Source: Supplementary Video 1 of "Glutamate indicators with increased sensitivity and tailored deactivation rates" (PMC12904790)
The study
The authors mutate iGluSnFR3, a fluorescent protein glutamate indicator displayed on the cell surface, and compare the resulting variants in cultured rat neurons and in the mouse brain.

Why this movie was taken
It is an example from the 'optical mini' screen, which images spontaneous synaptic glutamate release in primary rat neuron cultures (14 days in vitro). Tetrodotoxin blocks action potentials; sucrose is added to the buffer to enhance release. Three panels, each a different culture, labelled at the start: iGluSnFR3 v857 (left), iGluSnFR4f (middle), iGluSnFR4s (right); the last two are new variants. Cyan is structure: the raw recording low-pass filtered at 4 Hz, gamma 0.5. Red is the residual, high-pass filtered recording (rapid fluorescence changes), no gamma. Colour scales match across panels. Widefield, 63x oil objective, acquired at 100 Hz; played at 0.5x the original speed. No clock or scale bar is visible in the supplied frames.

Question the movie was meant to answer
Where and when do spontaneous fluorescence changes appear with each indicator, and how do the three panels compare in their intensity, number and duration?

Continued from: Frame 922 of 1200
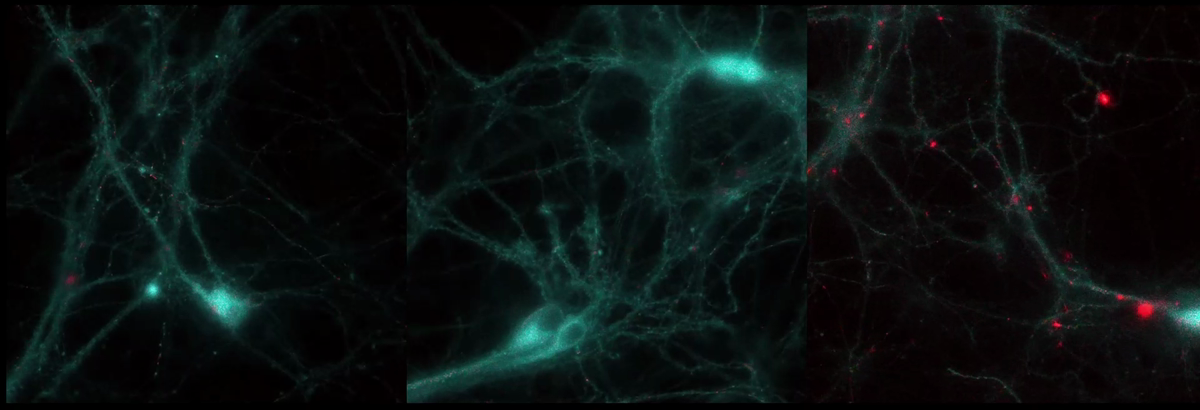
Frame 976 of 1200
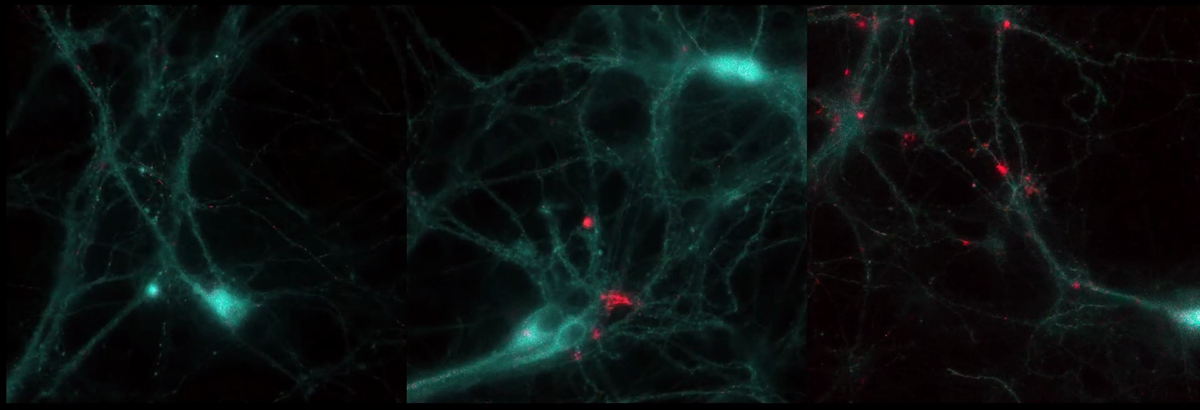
The iGluSnFR4s burst on the distant curled process reveals a long decay: it narrows onto one point over about 36 movie frames, then disappears. The larger flash near the cell body falls to a faint patch within 9, as another lights closer to the soma. Slow unbinding fits the long tail, but one indicator giving such different durations suggests that added vesicles, or how much glutamate reached the membrane, also matter. At the upper fork, puncta line one branch, dwindle to a remnant, and are followed by release on outer branches and then a strong flash, consistent with crowded boutons taking turns.

The iGluSnFR4f neurons lose a bright flash on the upper cell body within 9 frames. They end with a compact flash and an irregular one among the lower dendrites, both absent one sample earlier. The irregular signal probably reflects several boutons or glutamate reported along labelled branches; its decay is unseen. The iGluSnFR3 neurons show only weak spots.

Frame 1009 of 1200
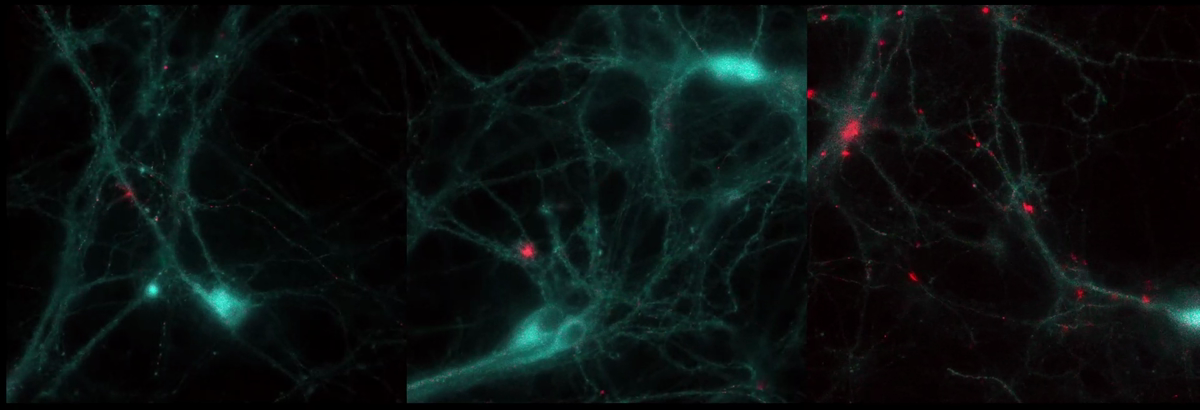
Boutons in the iGluSnFR4s culture pass through a lull, then many release within about 5 movie frames, on the neurite bundle, upper branches, lower division and a distant fine process. Sites so scattered fit a chance cluster of independent fusions better than a spreading signal. Most are still visible 6 frames later, when the fine-process flash has shrunk in place and a broad new flash has appeared at the hub.

One small hub punctum dims slowly over about 27 frames, while the larger flash above the upper fork is a faint remnant after 11. Such a steady fade suggests slow unbinding, although repeated small releases could also sustain it.

The iGluSnFR4f neurons now show the decays left open: the irregular signal is nearly gone within 5 frames, whereas the compact flash first enlarges, probably through further release, then almost vanishes in the next 6. A new strong flash ends the interval. The iGluSnFR3 neurons show weak, shifting spots and then one bright, compact flash on the main dendrite near frame 1007, which loses more than half its signal in 2 frames. This indicator can therefore report a strong release, and lets it go as quickly as iGluSnFR4f.

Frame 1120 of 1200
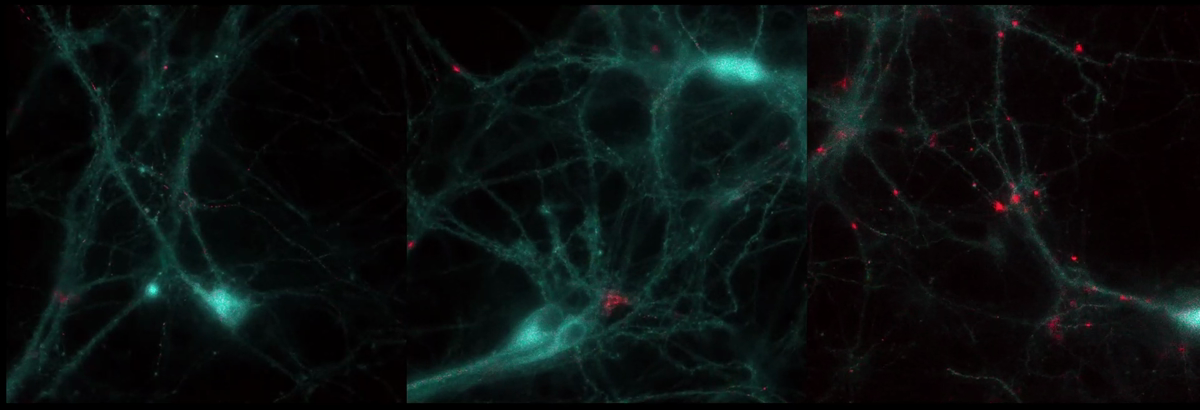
The iGluSnFR4s boutons go through another lull and then recover, with the upper fork releasing again and again. The last large hub flash is gone within 18 movie frames. The fork site lit at the same time fades, stays dark for about 60 frames, then flashes strongly again near frame 1101. Between those flashes a separate site just above it fires, and the second is followed by several discrete puncta. Slow unbinding cannot span that dark gap, so this neighbourhood must be releasing afresh, probably from crowded boutons.

Along the branch below the hub, the active site appears closer to the hub in three successive samples. The steps are uneven, and a site in the middle had already fired earlier, so independent fusion fits better than a travelling signal.

The iGluSnFR4f neurons flash strongly at several sites, including beside the upper cell body and at the culture's edge, and end with an irregular signal near the lower somata. The iGluSnFR3 neurons give clear flashes too: a bright one on the main dendrite near frame 1033, and one site near the cell body that fires twice about 14 frames apart. Most of these flashes halve within 2 to 6 frames, against about 12 for the strong iGluSnFR4s fork flash, again favouring slower unbinding in iGluSnFR4s.

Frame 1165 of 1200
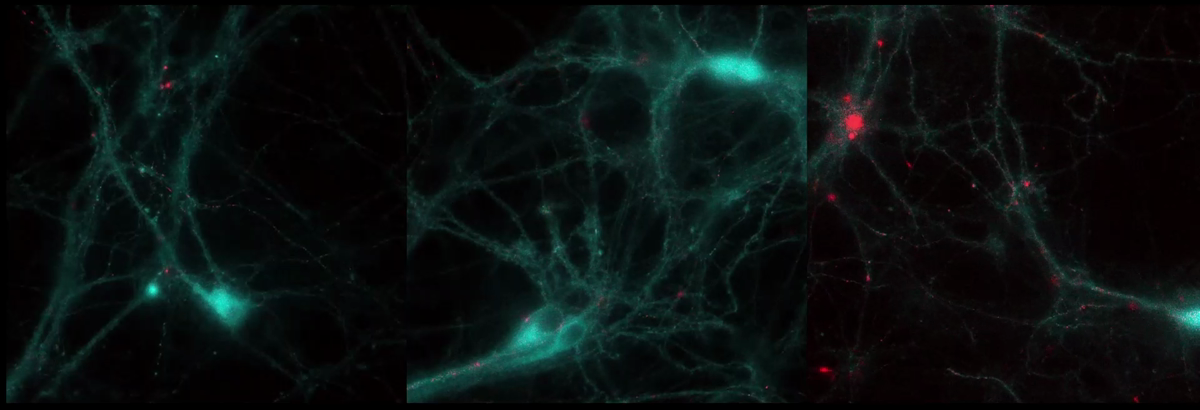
A neighbourhood at the hub of the iGluSnFR4s bundle suddenly releases a large amount of glutamate. A broad, round flash fills the hub's centre where one sample earlier, 8 movie frames before, only sites at its edges were lit. The surrounding membrane glows in speckles, probably glutamate spilling onto nearby indicator, with widefield blur adding to the halo. Many vesicles or several stacked boutons could supply it; its decay is still unseen.

Smaller iGluSnFR4s sites fade in steps: a punctum on an upper branch and a lobed flash at a branch crossing both leave a remnant after 8 frames and are gone by 16. A strong flash at the lower division, however, is nearly lost in 8, so tails vary.

The iGluSnFR4f neurons lose three signals, including the irregular one left open last time and a strong flash on a looping neurite, almost completely within 7 or 8 frames. That again favours faster unbinding, though modestly at this spacing. iGluSnFR3 release stays sparse and weak.

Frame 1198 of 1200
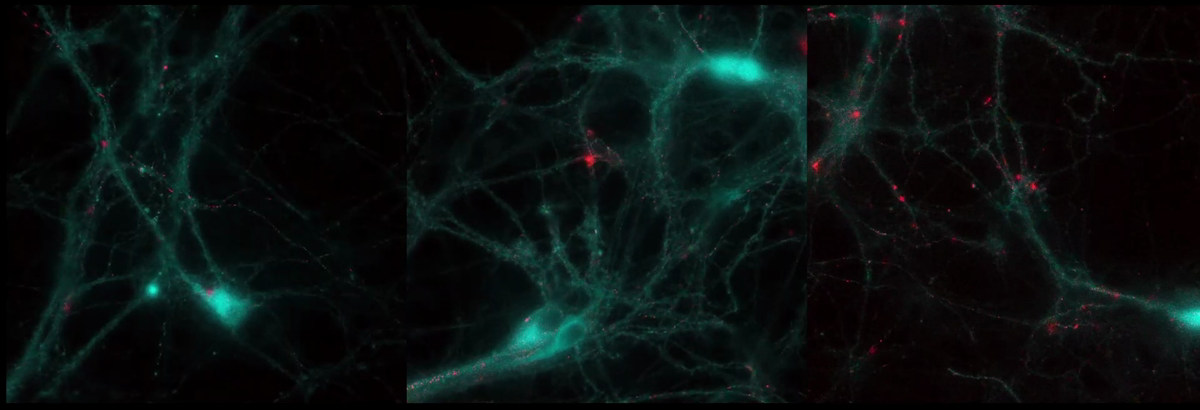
The iGluSnFR4s hub flash, left open last time, clears in place: it stays strong for at least 6 movie frames, then dwindles to speckled membrane by 22. A compact hub punctum lights 6 frames later, so release resumes there. A second large flash, at the bundle's lower edge, follows a similar course, shrinking to a small core over 22 frames from first view. Two such decays fit brief, large releases and slow unbinding better than leakage.

Between them, crowded boutons appear to take turns: above the hub, a new site brightens while its neighbour's remnant is still visible. On the branch below, one site lights, goes dark, then lights again, which requires fresh release.

The iGluSnFR4f neurons lose two compact flashes within 5 frames, again favouring faster unbinding. Their last signal strengthens across two samples, implying added glutamate. iGluSnFR3 spots stay few and weak. Throughout, iGluSnFR4s shows the most visible and often longest-lasting events, but separate cultures leave differences in synapse number or release rate unresolved.

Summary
Boutons release glutamate, which binds indicator on nearby neuronal membrane and brightens it. Tetrodotoxin blocks action potentials, so vesicles should fuse largely independently, more often with sucrose, as shown for iGluSnFR3 (PMC10250197). The flash's end depends on glutamate clearance and unbinding from the indicator; modelling suggests indicator can also delay uptake by competing with transporters (PMC7255799).

Rapid signal was nearly absent at frame 1, probably because the filter was settling: seven iGluSnFR4s sites were lit by frame 5 and at least three in every later frame after 121. Release then held steady, without rundown. Activity jumped among the neurite bundle, upper fork and lower division without a sustained travelling wave. Large flashes arose near frames 71, 523, 669 and 1177; the frame 669 burst reached full size at once, shrank in place and was down to a trace by about 697. The iGluSnFR4f neurons gave fewer but often strong flashes, as at 483 and 975. The iGluSnFR3 neurons gave the fewest, mostly small, though some were bright (1007, 1033). Frame numbers are used because the correspondence between movie and acquired frames was not verified.

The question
The movie answers this well for these three recordings. Visible changes occur at scattered points along neurites, recurring in favoured neighbourhoods. From frame 121 on, at one fixed brightness cut, iGluSnFR4s shows about 1,200 events, iGluSnFR4f about 310 and iGluSnFR3 about 170. Strong flashes make up a larger share in iGluSnFR4f (39%) than in iGluSnFR4s (19%) or iGluSnFR3 (17%), so the iGluSnFR4s excess is largely smaller events, plus the very largest flash (669). For isolated flashes of similar medium brightness, the median time to fall by half is about 8 movie frames in iGluSnFR4s and 2 in both others; for the brightest it is 10 against 4. Slower unbinding in iGluSnFR4s is the likeliest reason, and iGluSnFR4f and iGluSnFR3 are not separable at the two-frame steps measured. One culture each, different synapses and expression, high-pass filtering and clipped bright centres prevent strict ranking or true decay constants.

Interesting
First, iGluSnFR4s occasionally reports huge, round bursts (523, 669, 1165) that clear in place. They could reflect multivesicular release, stacked boutons or non-synaptic release. The events are certain, the source is not, and display clipping hides their true peaks. Confocal imaging with a red vesicle-fusion reporter, with and without tetanus toxin or sucrose, would help.

Second, release keeps returning to the same sites: one spot on the iGluSnFR4s bundle gave about 18 events, and two iGluSnFR3 sites near a cell body stayed lit for about 20 to 40 frames (327-361, 693-735), although isolated flashes fade in a few. Repeated release there is probable. In cultured hippocampal neurons, spontaneous rate differs widely between boutons and tracks the readily releasable pool (PMC11063817). The apparent rounds of iGluSnFR4s release, however, are no more clustered in time than randomly shuffled onsets, a test that would have detected ten added bursts of ten events. Mapping events onto synaptic markers would separate one busy bouton from close neighbours.

Third, durations vary within iGluSnFR4s, and small puncta sometimes outlast larger neighbours. Local transporter clearance, the amount of glutamate or successive fusions may modify the unbinding tail. This is moderately likely. Unfiltered traces, brief glutamate uncaging at these sites and transporter block with TBOA would separate the causes.

